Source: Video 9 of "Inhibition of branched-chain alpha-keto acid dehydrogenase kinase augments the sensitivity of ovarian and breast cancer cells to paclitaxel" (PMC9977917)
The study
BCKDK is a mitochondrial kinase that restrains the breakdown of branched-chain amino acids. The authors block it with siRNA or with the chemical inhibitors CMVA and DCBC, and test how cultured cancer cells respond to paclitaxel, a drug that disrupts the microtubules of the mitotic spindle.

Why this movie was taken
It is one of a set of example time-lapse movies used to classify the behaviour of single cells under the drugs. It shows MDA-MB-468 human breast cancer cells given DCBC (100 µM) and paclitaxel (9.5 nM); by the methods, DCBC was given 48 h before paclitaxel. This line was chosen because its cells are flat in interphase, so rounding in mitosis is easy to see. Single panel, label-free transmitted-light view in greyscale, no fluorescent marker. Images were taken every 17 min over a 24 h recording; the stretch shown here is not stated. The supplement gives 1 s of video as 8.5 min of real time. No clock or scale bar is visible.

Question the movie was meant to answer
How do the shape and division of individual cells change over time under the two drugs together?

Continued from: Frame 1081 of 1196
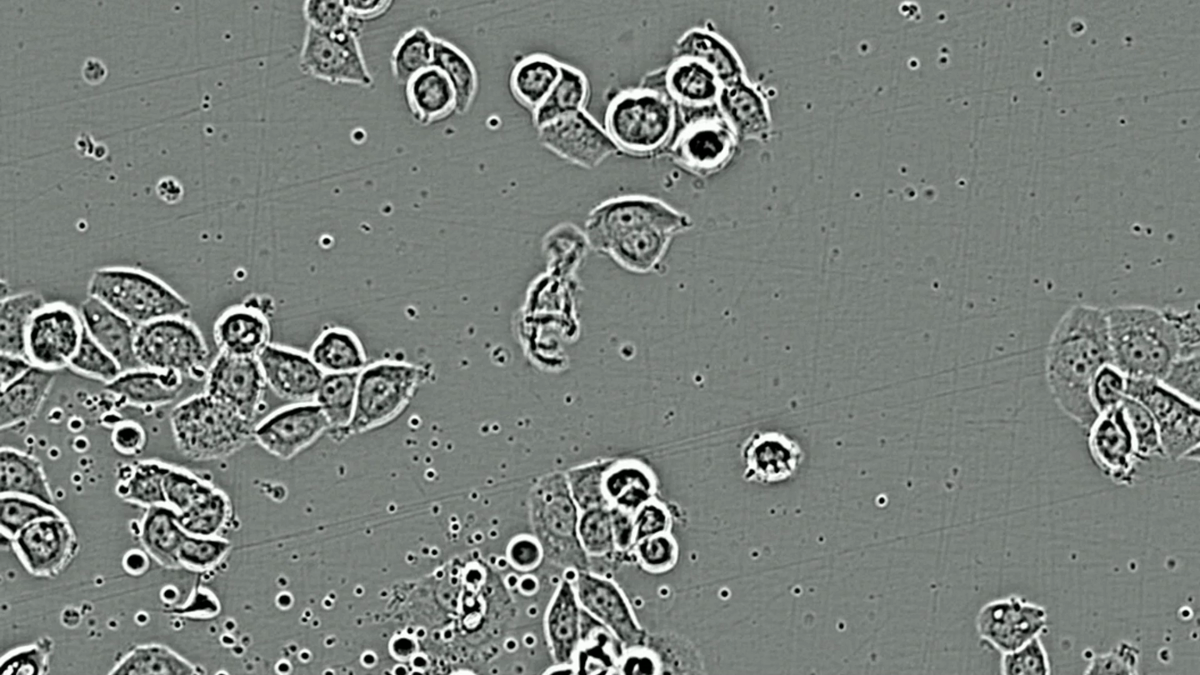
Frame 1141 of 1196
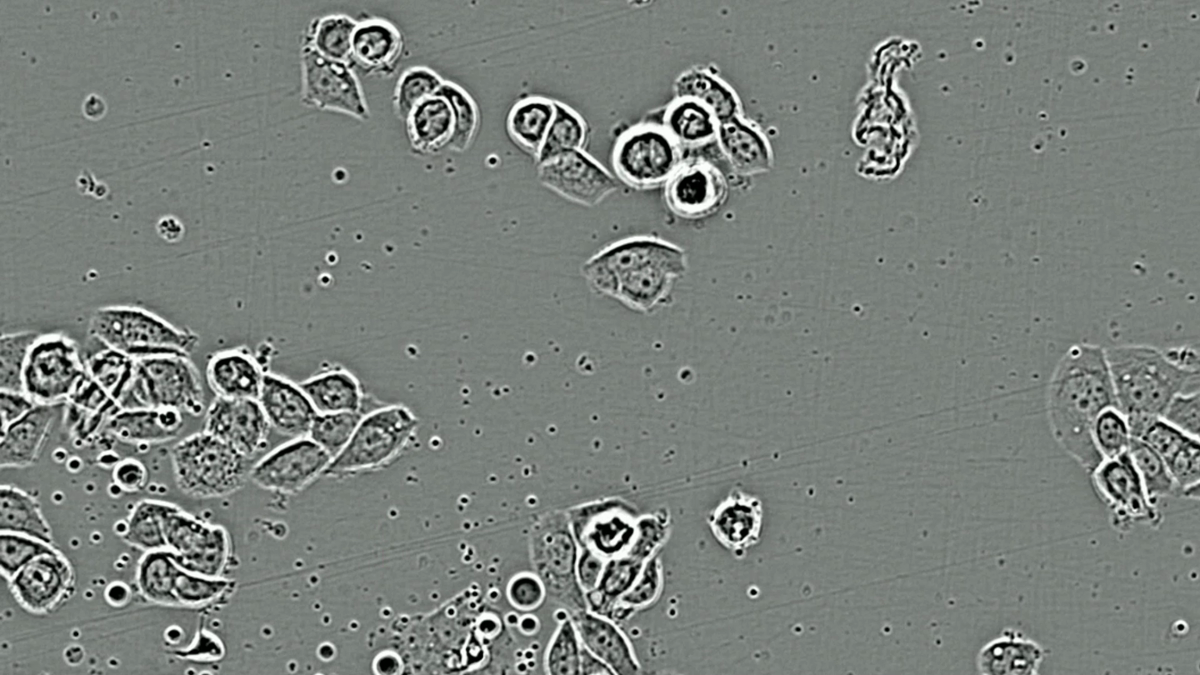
The marked cell is now spreading further as one undivided cell, its tapered body slipping along its neighbour with nucleoli visible. Its upper neighbour has flattened from a dome to an angular shape, so re-adhesion dominates this corner. The central row's two outer spheres have also re-spread into angular, attached cells, so my suspicion of early death there now looks wrong. The larger sphere beside them behaves differently: round for about 3.4 h, it now holds jagged dark material inside a strong rim, which could be mitosis or early death.

In the upper island, the lower cell has become almost spherical around a compact dark mass. It has been round for about 2.5 h and without a visible nucleus for about 1.7 h, with no furrow, which makes delayed mitosis with condensed chromosomes the leading reading; early death remains possible, and paclitaxel's part is not shown. The broad rounded cell in the left island has lost much of its bright rim, weakening mitotic entry. Beside it, narrow, crumpled profiles have appeared, most likely floating debris that has settled over the cells.

The isolated dying cell has drifted again and the floating debris has crossed the field; neither is held by adhesions.

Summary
MDA-MB-468 cells balance spreading, through adhesions and actin protrusion, against actomyosin contraction. In mitosis contraction should win and the cell rounds, aligns its chromosomes and divides; paclitaxel disturbs the spindle, and DCBC should release branched-chain amino acid breakdown. The movie holds 20 images, 17 min apart, spanning 5.4 h.

Most cells stayed attached and interphase-like while repeatedly reshaping. The marked cell rounded at about 1.7 h and stayed compact until 4.8 h. Its footprint changed little, with a brief taper at 2.8 h and nucleus-like contents throughout. By 5.1 h it had flattened to about half as much area again, still one cell. In the upper island another cell rounded by 2.8 h, lost its visible nucleus by 3.7 h, and held a compact dark mass, undivided, at the end. A blebbing mass at the right was replaced by two intact cells, seen from about 2 h, one of which later spread. One flat island cell blebbed by 0.6 h and was dispersed by 1.4 h. A sphere lying over a flat cell fragmented from about 2.6 h, and an isolated sphere became ragged by 4.0 h.

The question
The movie answers partly. Its marked cell goes flat, rounded and flat again without dividing (frames 1, 361–1021, 1081–1141), the behaviour the supplement offers it to illustrate. Whether that was mitotic exit without division or an interphase contraction is not settled; the persistent nucleus favours contraction. No division was seen directly. The right-hand mass becoming two cells (frames 121–421) is a possible one, mostly hidden by the field edge. The best candidate for delayed mitosis is the upper-island cell (frames 781–1141). In a companion recording under both drugs, a marked cell became two about 50 min after rounding, so this cell is slower. Death, probably apoptotic, is best shown by frames 121–301 and 541–601. Without a DNA marker, untreated cells or matched counts, neither shapes nor deaths can be attributed to DCBC, paclitaxel or their combination.

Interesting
Cells with visible nuclei rounded for minutes to hours, then re-spread. In U2OS cells, 100 nM paclitaxel raises myosin activity through GEF-H1 [PMC13559774], and taxanes activate RhoA [PMC13751295]. Those doses are far above 9.5 nM, so paclitaxel's role in this contraction is a guess. Histone and myosin reporters, with and without each drug and a ROCK inhibitor, would separate it from mitotic slippage.

A rounded cell sat within the outline of a flat cell (frames 1–481), then broke up while the flat cell remained spread. Paclitaxel promotes engulfment of rounded mitotic cells in other adherent epithelia [PMC5505699], but scattering debris favours a cell merely lying on top. Confidence in engulfment is low. Membrane labels in two colours with confocal sections would decide.

Blebbing was a poor guide to fate: the right-hand mass blebbed violently yet two apparently living cells followed, whereas the island cell that blebbed was dispersed. The isolated sphere stayed round for about 4 h before becoming ragged, from detachment or mitotic arrest; I am unsure which. Histone and caspase reporters, recorded from drug addition, would distinguish these.

